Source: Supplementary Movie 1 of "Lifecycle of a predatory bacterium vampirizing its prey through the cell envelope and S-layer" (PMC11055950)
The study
The authors use live phase contrast and fluorescence microscopy and cryo-electron microscopy to follow Bdellovibrio exovorus, an obligate epibiotic predator (one that feeds from outside its prey), with Caulobacter crescentus as prey. They examine predator growth and division, the fate of the prey, and whether the prey's protein S-layer matters.

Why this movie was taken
It covers the start of the interaction, with wild-type C. crescentus CB15N, which carries an S-layer. Unsynchronised prey were immobilised on the chitosan-coated bottom of a microfluidics chamber, and filtered predators were flowed in; the enclosure was at 28 °C. Single phase contrast panel, no fluorescent marker; cells look dark on grey. Prey are the larger, typically crescent-shaped cells, some with a thin stalk; predators are smaller and vibrioid. The printed clock is minutes:seconds, running from 00:00 to 00:13. The file has 1400 frames. Frame interval and scale are not stated.

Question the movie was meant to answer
How do predator cells behave around prey cells, and on what timescale do the two interact?

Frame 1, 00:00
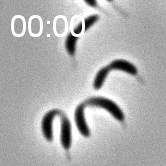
This system pairs a sessile prey with a hunter that must find it. Caulobacter crescentus divides asymmetrically: a stalked mother, curved by the crescentin filament along its inner side, elongates, constricts near the middle and releases a swarmer daughter. Its outer membrane is covered by the RsaA S-layer, a protein lattice that a predator must cope with before touching the membrane. In Bdellovibrio generally, attack-phase cells swim fast on a polar flagellum and do not divide until they have fed on prey; B. exovorus stays outside, attached to the prey surface, and draws out its contents. The experiment asks how such swimmers meet, probe and hold onto prey, over seconds.

At the start the prey appear intact and uninfected. Their bodies are uniformly dense, as expected of cells that have kept their cytoplasm, and thin stalks extend from one pole of several of them. Three are long and narrowed or paler partway along, consistent with predivisional cells close to separating, though part of the paling could be a bend lifting out of focus. I see no cell of predator size and shape, free or attached, so this is a pre-contact baseline. Thirteen seconds is too short for prey growth, so rapid changes should reflect motility and contact.

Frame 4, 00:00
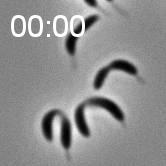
The prey are unchanged and still uncontacted: every Caulobacter body keeps its position, curvature and density, and I see no predator-sized cell free in the medium or on a prey surface. The two images are only a fraction of a second apart, so this is what prey held on chitosan should look like before an encounter. It also sets a useful baseline, because the bodies and stalks barely shift, and any later jolt of a prey cell would more likely come from a predator pushing on it than from the prey's own motion. The background and halos dim across the whole field at once, which is an imaging change and not a loss of prey contents. The narrowed midregions of the long cells look the same, so nothing here further separates constriction from a bend out of focus.

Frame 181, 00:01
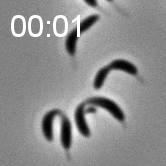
A predator swims in and settles against a prey cell, the first encounter of the movie. At about 0.7 s a faint streak, longer than a cell and so made by fast movement within one exposure, crosses the medium below the open side of the long prey's bend. In the next image, 0.03 s later, a small dark body of B. exovorus size is inside the concave bay, probably the same cell arriving by flagellar swimming. It stands just clear of the prey for less than a tenth of a second, then wobbles and blurs against the bend beside the pale midregion until about 00:01. From then on it keeps its place to the end of the interval, though its outline still flickers. A free swimmer would have left, so it is probably held at the prey surface.

Whether this is a loose touch or firm attachment is unresolved. In B. bacteriovorus, type IV pili sit on the pole opposite the flagellum, and B. exovorus also has polar pili, probably used for first attachment (PMC4237445); here I cannot tell which pole faces the prey. The prey neither jolts nor loses density, so contact has no visible effect yet.

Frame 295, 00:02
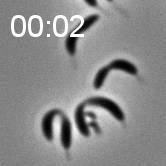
A second predator joins the first on the same prey cell, and its landing is caught. At about 2.3 s a blurred body appears in the bay, clearly apart from the first predator. It passes over the first, spreads into pale defocused rings just above the surface, and about 0.1 s after it appeared has one end against the inner flank of the prey's shorter arm. Growth or division of the first predator could not do this; the newcomer swam in.

From there the end near the prey stays put while the outer end sweeps widely for about a quarter of a second, now smeared, now seen as a curved vibrioid pointing into the medium. That motion suggests a body tethered by one pole and still driven by its flagellum or by Brownian motion; the opposite, free pole is probably the flagellated one.

The first predator briefly shrinks to a blurred stub just after 00:02 and recovers, then late in the interval bends down from its contact toward the newcomer, so it too is held but not rigidly fixed. The prey keeps its place and density, so two contacts cause no visible damage, and the first predator does not exclude another.

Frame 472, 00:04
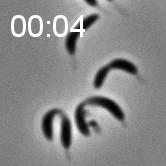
The first predator swings widely about its contact while the second holds its place. Up to about 3.8 s the first curves down along the prey's flank as an arch, its outer end lying over or against the second predator. Then it swings back up into the bay within about a tenth of a second, blurs, and from about 3.9 to 4.6 s pales to a faint stub against the prey's inner flank. One end keeps near the same spot throughout, so these movements fit a body pivoting on a flexible tether. The two predators may simply have bumped; nothing shows that they bind each other.

A cell swimming off should vanish abruptly, and none is seen leaving. The fading over several tenths of a second, and the remaining stub, fit better with the cell tilting out of the focal plane while one end stays near the surface. Slow detachment upward remains possible, so its contact may be reversible.

The second predator keeps a compact, dark body near the prey and a fainter outer end beside the shorter arm. The prey does not move or lose density, and the neighbouring Caulobacter remain uncontacted, so these seconds show predators adjusting their hold, with no visible sign of feeding.

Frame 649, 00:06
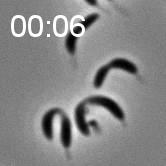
The second predator is settling into a sustained hold, while the first stays near its contact but still moves. The second keeps the same place and angle beside the shorter arm for the whole interval, about four seconds after arriving, and its outer end flickers less than in its first second. A free cell of this size would be turned noticeably by Brownian motion within a second or so, and a swimming one would leave, so its steady pose points to a stiffening attachment and probably a flagellum that is stopped or pushing little. Whether pili, the outer membrane or the S-layer lattice carries the bond cannot be seen.

The first predator's faint stub is not fixed: around 5.5 s it draws in against the prey's inner flank for about a tenth of a second, so that it almost merges with it, then comes back out at the same spot. Returning to one place favours a tethered cell tilted out of focus over slow upward detachment, since a departing cell should have kept fading.

Blurred swimmers cross the medium below the prey around 00:06 without approaching them. The prey shows no displacement or loss of density, so attachment has outlasted several seconds without visible feeding or damage.

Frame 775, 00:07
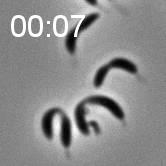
The second predator stays tethered beside the prey's shorter arm, but its body still changes tilt around the contact. Its outer half first fades further, until about 6.8 s, then comes into view around 00:07 as a curved arm reaching away from the prey, while the inner end keeps its place. Apart from a flicker lasting a few hundredths of a second it then stays in view, so this is one tilt into a new resting pose more than repeated rocking. The whole vibrioid is now seen as a hook with one end at the prey surface, the strongest evidence so far for contact by one pole. The prey's edges keep the same sharpness, so the predator moved and not the focus. Brownian motion or a weak flagellar push on a flexible bond is the likely cause; a shortening or rotation of the tether would look the same.

The first predator's faint stub persists on the inner flank. The prey neither moves nor pales, so about five seconds of attachment have produced no visible loss of contents.

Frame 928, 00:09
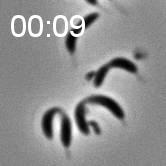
A third predator has now caught a different prey cell, so attachment is spreading beyond the first host. At about 8.3 s a faint blur appears beside the outer flank of the neighbouring predivisional Caulobacter, on the half away from the stalk. Only 0.03 s later the predator is sharp and anchored by one end, its body standing straight out from the prey. Over the next third of a second the free end sweeps through a wide arc, blurring toward the prey's midregion and back, then hangs alongside the flank and finally tilts outward again, while the contact stays put. As with the second predator, this supports one-pole attachment with a flexible bond and a wide swing soon after landing, probably driven by residual flagellar thrust or Brownian motion. Contact on the convex side also shows that the prey's concave bay is not required.

A fourth small body darts in at about 9.2 s and hovers off that cell's stalked pole, with only a narrow gap to the prey. It is fan-shaped, with its narrow end toward the prey, as if its outer end were swinging. It is probably a predator testing the surface, but contact is not resolved.

The second predator keeps its hold, the first's faint stub persists, and neither contacted prey is displaced or visibly paler.

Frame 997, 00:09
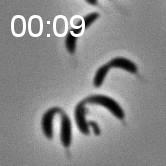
The third predator has let go of its prey, showing that early attachment is reversible. It hangs quietly along the outer flank, then at about 9.6 s its free end flips round to point toward the prey's midregion, the body foreshortens to a small stub for about a tenth of a second, and it is off. The next two images catch it escaping: first clear of the prey, then beside the other two long prey cells, about one of its own lengths further in 0.03 s. That speed, some thirty body lengths a second, means flagellar swimming and not drift. The contact lasted about 1.4 s. Flagellar thrust probably broke a weak first bond, perhaps one made by pili; in B. bacteriovorus a short reversible attachment precedes the irreversible one (PMC4237445). Whether this predator rejected the site or failed to secure it is unknown.

The fourth body held its fan-shaped pose near the stalked pole for about 0.2 s in all before vanishing. A passing swimmer would have crossed several body lengths in that time, so this was more likely a very brief touch.

The second predator keeps its hooked pose about seven seconds after arriving, and the first's faint stub persists. The released prey looks intact and unmoved, so a brief contact leaves no visible injury.

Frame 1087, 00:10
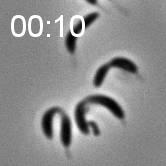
A predator has caught the stalked half of the predivisional prey, the same cell that lost its attached predator less than a second earlier. At about 10.4 s a blurred body appears on the convex flank of that half, holds there for about 0.15 s, then shows on the concave side and stays beside it to the end of the interval, shifting a little along the flank. From its first appearance a body or its blur lies at this half in every image, about half a second in all. A swimmer moving a body length every few hundredths of a second would have gone, so the likely reading is one predator tethered over or under the prey and swinging from side to side, mostly out of focus. A free swimmer circling close by is less likely, but the point of contact is hidden. It may be the released third predator come back, the fourth, or a new one.

If so, the half bearing the stalk can be gripped as well as the half away from it.

The second predator keeps its hooked pose almost unchanged, about eight seconds after arriving, with less flicker than around 00:07, so its hold may be stiffening. The first's faint stub persists and becomes slightly denser, and all prey remain dense and in place.

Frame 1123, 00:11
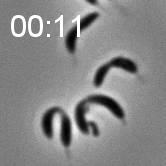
The predator at the predivisional prey stays on, swinging from one side of the stalked half to the other. The blur on the concave side thins, and by about 10.95 s a body lies on the outer side near the stalked pole. Around 00:11 it moves over the prey itself: this half now looks wider on both flanks, with small pale spots inside, while the other half of the same prey is unchanged. The prey cannot swell or lose contents in a tenth of a second and keep its outline elsewhere, so the change is best explained by the predator lying above or below it, where two overlapping bodies distort phase contrast. The presence is unbroken for about 0.8 s, longer than a pass at swimming speed allows, and it resembles the wide early swings of the second and third predators. Because the contact point is hidden, attachment is inferred and not seen.

The second predator, meanwhile, holds its hooked pose on the other prey for a ninth second with almost no flicker, supporting a firmer bond. The first's faint stub persists. No prey is displaced or clearly loses density.

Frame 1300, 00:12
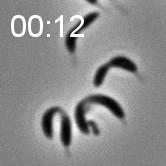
The predator on the predivisional prey settles: after one more swing to the outer side of the stalked half it stops at about 11.3 s and then keeps nearly one pose to the end of the interval, with a short slip toward the concave flank around 11.6 s. That half carries a dark rim along its outer edge, a smaller one along the inner edge and a pale spot between, while the opposite half and the uncontacted neighbours do not change. The pattern fits a predator resting on top of or beneath the prey, and its steadiness after about 0.9 s of swinging repeats the second predator's course from loose to quiet. A loss of prey contents is unlikely, since the change came abruptly with the predator and is partly a darkening outside the prey's old edge.

The second predator stays attached beside the other prey's shorter arm, now for roughly ten seconds, its hooked pose almost unchanged. This fits a bond that has stiffened or a flagellum that has stopped pushing; phase contrast cannot separate the two. The first predator's stub persists on the inner flank, a little denser than at 00:09.

An occasional blurred swimmer still crosses the field for an instant without stopping. The hosts stay in place and dense where no predator overlies them.

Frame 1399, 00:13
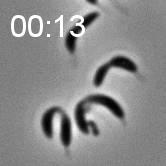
The movie ends with three predators apparently in place and no visible change in the last second. The second is still hooked beside the shorter arm, about 11.5 s after it arrived, its free end nearly still. The first's stub remains on the inner flank, denser than at 00:09 but never again sharp. The predator over the stalked half of the predivisional prey has kept its pose since about 11.3 s. For these last two, attachment is inferred from a fixed position, since the contact is hidden or out of focus.

Across the movie, then, predators reach prey within hundredths of a second at swimming speed. Contact ends within 0.2 to 1.4 s in two cases, the shorter one unresolved, and appears to last to the end of the recording in three. The lasting ones start with wide swings and then grow quieter, which suggests a reversible first touch followed by a firmer bond or a stopped flagellum, although the bond's molecules cannot be seen. The S-layer-bearing prey did not prevent a hold lasting seconds. The hosts remain unmoved and show no general paling, so feeding and killing, if they follow, must take longer; in the study's hours-long movies, prey with attached predators pale over an hour or more.

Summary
B. exovorus swimmers meet immobilised, S-layer-bearing Caulobacter, touch them, and either leave or stay attached outside. At 00:00 the prey are dense and uncontacted. At about 0.7 s a predator darts into the concave bay of a long prey cell, and at about 2.4 s a second lands on the inner flank of the same arm. The first swings about its contact, then shrinks to a stub around 00:04, probably by tilting out of focus; its continued attachment is inferred. The second keeps its place for about 11.5 s, hooked with one end at the prey. Its free end sweeps widely just after landing, tilts into view around 00:07, and is nearly still from about 00:10. A third predator holds the neighbouring predivisional prey by one end for about 1.4 s, from 8.3 s, and swims off. A fourth hovers at that cell's stalked pole for about 0.2 s. At about 10.4 s another arrives at its stalked half, swings from side to side, and from about 11.3 s rests over or under it to the end. No prey shows general paling, shrinks or is pushed aside, so feeding and killing are not seen.

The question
Predators swim in and gain contact within about a tenth of a second, swing on that contact for a few tenths of a second to a second, and then either leave or become quiet. Contact was transient in one clear case, about 1.4 s at 00:08 to 00:09, and in one doubtful case of 0.2 s. It appeared sustained in three: from 0.7 s (inferred after 00:04), from 2.4 s (seen throughout) and from 10.4 s (inferred, since the predator overlies the prey). The images at 00:02 and 00:13 show the second predator's landing and final pose, those at 00:09 the release, and those at 00:10 and 00:12 the last arrival before and after settling. Attachment therefore begins within seconds on wild-type prey. The movie does not show how long holds last, whether they lead to feeding, which pole binds, or whether the S-layer helps or hinders, since there is no comparison strain. Only five encounters were seen, and the same predator may account for more than one.

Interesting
First, predators held both halves of the prey. Three contacts fell on the half away from the stalk and a later, probably lasting one on the stalked half, so neither half is excluded. Whether one is favoured cannot be judged from so few. Mapping many contacts on prey with labelled poles would test it.

Second, two predators settled on one arm, in the concave bay, within about two seconds, and the first one's free end then lay over or against the second for almost a second. The bay may trap swimmers, or a first arrival may not exclude or may even attract another; chance is also plausible. The clustering is clear, its cause is not. Comparing attachment rates and spacing on straight prey lacking crescentin would help.

Third, contacts went from wide swings to near stillness: over several seconds in the second predator and over about 0.9 s in the last one. The third also had a quiet half second but then flipped and left, so quiet does not guarantee a firm bond. This could mean a weak, flexible bond that matures, or a flagellum that stops. In B. bacteriovorus, reversible attachment precedes irreversible attachment, and type IV pili are thought to act in the first step (PMC4237445). Confidence is moderate for the behaviour and low for the mechanism. High-speed imaging with labelled flagella, and predators lacking functional pili, could separate these.

